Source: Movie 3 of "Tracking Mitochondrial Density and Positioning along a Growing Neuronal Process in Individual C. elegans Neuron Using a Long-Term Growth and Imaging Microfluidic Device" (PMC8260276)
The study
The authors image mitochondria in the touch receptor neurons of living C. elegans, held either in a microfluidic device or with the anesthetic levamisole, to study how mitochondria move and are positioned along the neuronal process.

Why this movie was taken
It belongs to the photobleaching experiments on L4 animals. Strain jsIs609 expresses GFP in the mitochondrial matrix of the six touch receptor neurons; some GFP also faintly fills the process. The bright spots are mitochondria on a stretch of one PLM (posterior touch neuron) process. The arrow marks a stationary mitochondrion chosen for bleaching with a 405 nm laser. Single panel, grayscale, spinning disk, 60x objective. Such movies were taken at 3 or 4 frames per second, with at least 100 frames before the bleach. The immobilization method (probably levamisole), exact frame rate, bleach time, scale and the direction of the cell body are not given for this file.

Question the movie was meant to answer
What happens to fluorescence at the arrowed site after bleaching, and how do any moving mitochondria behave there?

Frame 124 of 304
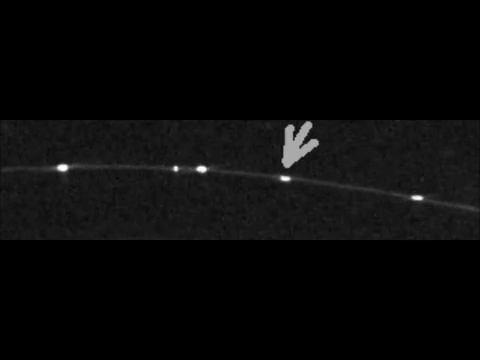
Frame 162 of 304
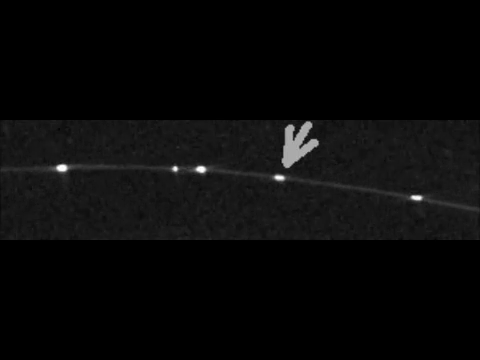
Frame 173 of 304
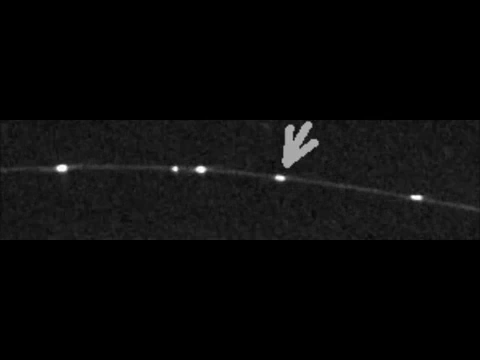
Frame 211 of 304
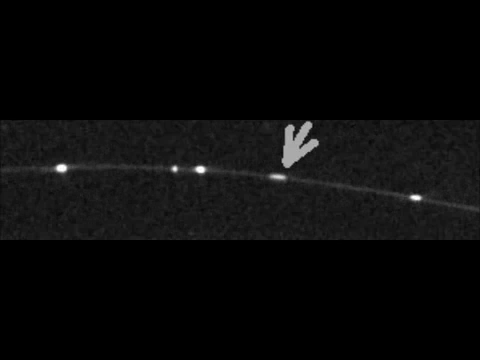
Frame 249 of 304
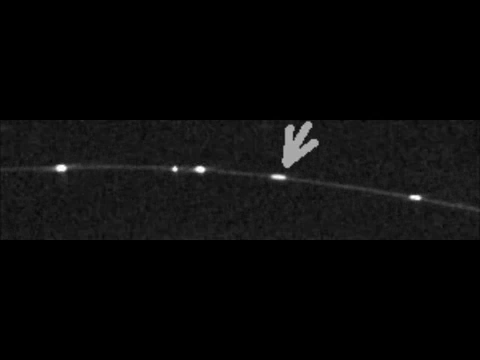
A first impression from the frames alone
A moving mitochondrion parks almost exactly on the bleached mitochondrion's old position and stays to the end. Seen: after crossing several body lengths of process, the mover loses net progress by about frame 143. It stays centred, within a small fraction of its length, where the target's centre had been, allowing for the slight common drift of all the mitochondria. Its earlier stops along the bare process were much shorter. Inference: the dark organelle may hold it, or both may use one pre-existing docking site in the cytoskeleton. A third option is that laser exposure made this spot sticky, through microtubule damage, local calcium or local ATP loss. Such precise re-use of a position would be notable, because it implies that positions along the process are specified and not only occupied. One event cannot separate these options.

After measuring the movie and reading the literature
A moving mitochondrion stops at a bleached one
In one worm neuron, one moving mitochondrion stopped where a neighbour had been darkened by a laser and then lengthened to about that neighbour's size, perhaps because the two fused; the authors already describe and plot this event as a "pause".

What cannot be answered comes first. There is no membrane label, no laser control on bare process, and no site that a mitochondrion had left. So the cause of this halt is untested, and all that follows concerns one event in one neuron.

The event is real. A mitochondrion travels along the process of a touch neuron and stops where another had been bleached. After drift correction it sits 0.33 +/- 0.50 px from the old centre in frames 141-176 and at most 2.2 px away to the end, against a target width of 12.5 px. It stays 170 frames; its longest earlier stop was 25. A random stop on the same path would fall that close in about 4-7% of cases, so a single event is only suggestive.

About 55 frames after arrival the visitor lengthens from 8.5 to 13.5 px, close to the target's edges, while docked neighbours do not change. Before contact a faint bump marks the old position. My best reading, at 60%, is that the dark mitochondrion is still docked, holds the visitor and fuses with it. Bleaching does not remove an organelle, so the first reader's idea that an empty, specified position was re-used is not tested here.

Some measurements go against fusion. The bump grows in step with the refilling process and may be free GFP. Total signal rises about 27% and the peak falls only 6-10%, where simple sharing predicts no rise and about a one-third fall; clipped display makes this undecided. The body later narrows to 10.5 px. Overlap with a change of shape remains at 20%.

Among the three movies the halt occurs in 1. In another the mover leaves a piece and goes on to rest against an unbleached mitochondrion, and in the third it crosses. This speaks against laser-made stickiness as a general rule, as does the authors' lack of a significant flux difference, but does not exclude it for this spot.

The paper already reports this. It states that paused mitochondria sometimes fill the bleached one's whole area, counts pauses and plots this event as Extended Data Fig. 3-2E, with docked mitochondria at matching fractions 0.32, 0.39 and 0.62. Extended Data 3-1 adds nothing on it. The nearest other paper, in fly axons, showed abrupt recovery of bleached mitochondria by passing ones and proposed that stationary mitochondria retain them. Only the numbers for this event are new.

A by-product: in 3 of 3 movies the caption does not match the file. s01 is the split, s02 the cross, s03 the pause.

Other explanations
Mutually exclusive shares; fusion 60%.
1. Overlap with shape change, no fusion: 20%. For: later narrowing, weak fall in peak. Against: lengthening only at the site, edges near the target's, paling in Fig. 3-2E.
2. Shared cytoskeletal dock does the holding, dark organelle irrelevant or gone: 10%. For: stationary mitochondria in these neurons are mostly at actin-rich regions (source's citation); bump could be a swelling. Against: does not by itself give the lengthening. (A dock may also contribute under fusion.)
3. Laser-made sticky spot: 7%. Against: 1 of 2 other movies shows a crossing, and in the other most of the mover leaves and comes to rest against an unbleached mitochondrion; the authors' flux across bleached (n=15) and unbleached (n=18) does not differ significantly. Flux is not dwell time, so not excluded.
4. Chance stop: 3% (positional chance 4-7%; bare-process stops occur but last at most 25 frames here; about frames 131-155 in s02).
Artefacts (drift, focus, repeated frames) checked and not the cause; clipping limits brightness only.

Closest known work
PMC8260276 (source, opened): the same event plotted; lacks the position and width measurements.
PMC4705540 (Drosophila larval motor axons, opened) is the nearest other paper: bleached stationary mitochondria recover abruptly, always as a moving one passes; of 23 recoveries 6 fusion, 17 fusion plus fission; its model has stationary mitochondria retaining passing ones. Differs in animal and neuron, and gives no sub-pixel halt position in the passages read. What is left as new: only a measured offset and width time course for one event.
PMC5997755 (opened by word search, no match). PMC8422848 seen in search only. Sood et al. 2018 known only through the source's citation.

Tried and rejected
First ridge trace missed the process, redone. An uncensored 60% rise in integrated brightness shrank to about 27% when clipped pixels were censored. My earlier statement that the bump shows the dark organelle is still there was too strong: it tracks process refill. Earlier rival shares overlapped and are now exclusive; fusion lowered from 80% to 60%. Position of the retained piece in s01 (+3.4 px, target sigma 8.75) is too coarse for a precision claim. Searches found no separate paper on precise re-use of a position.

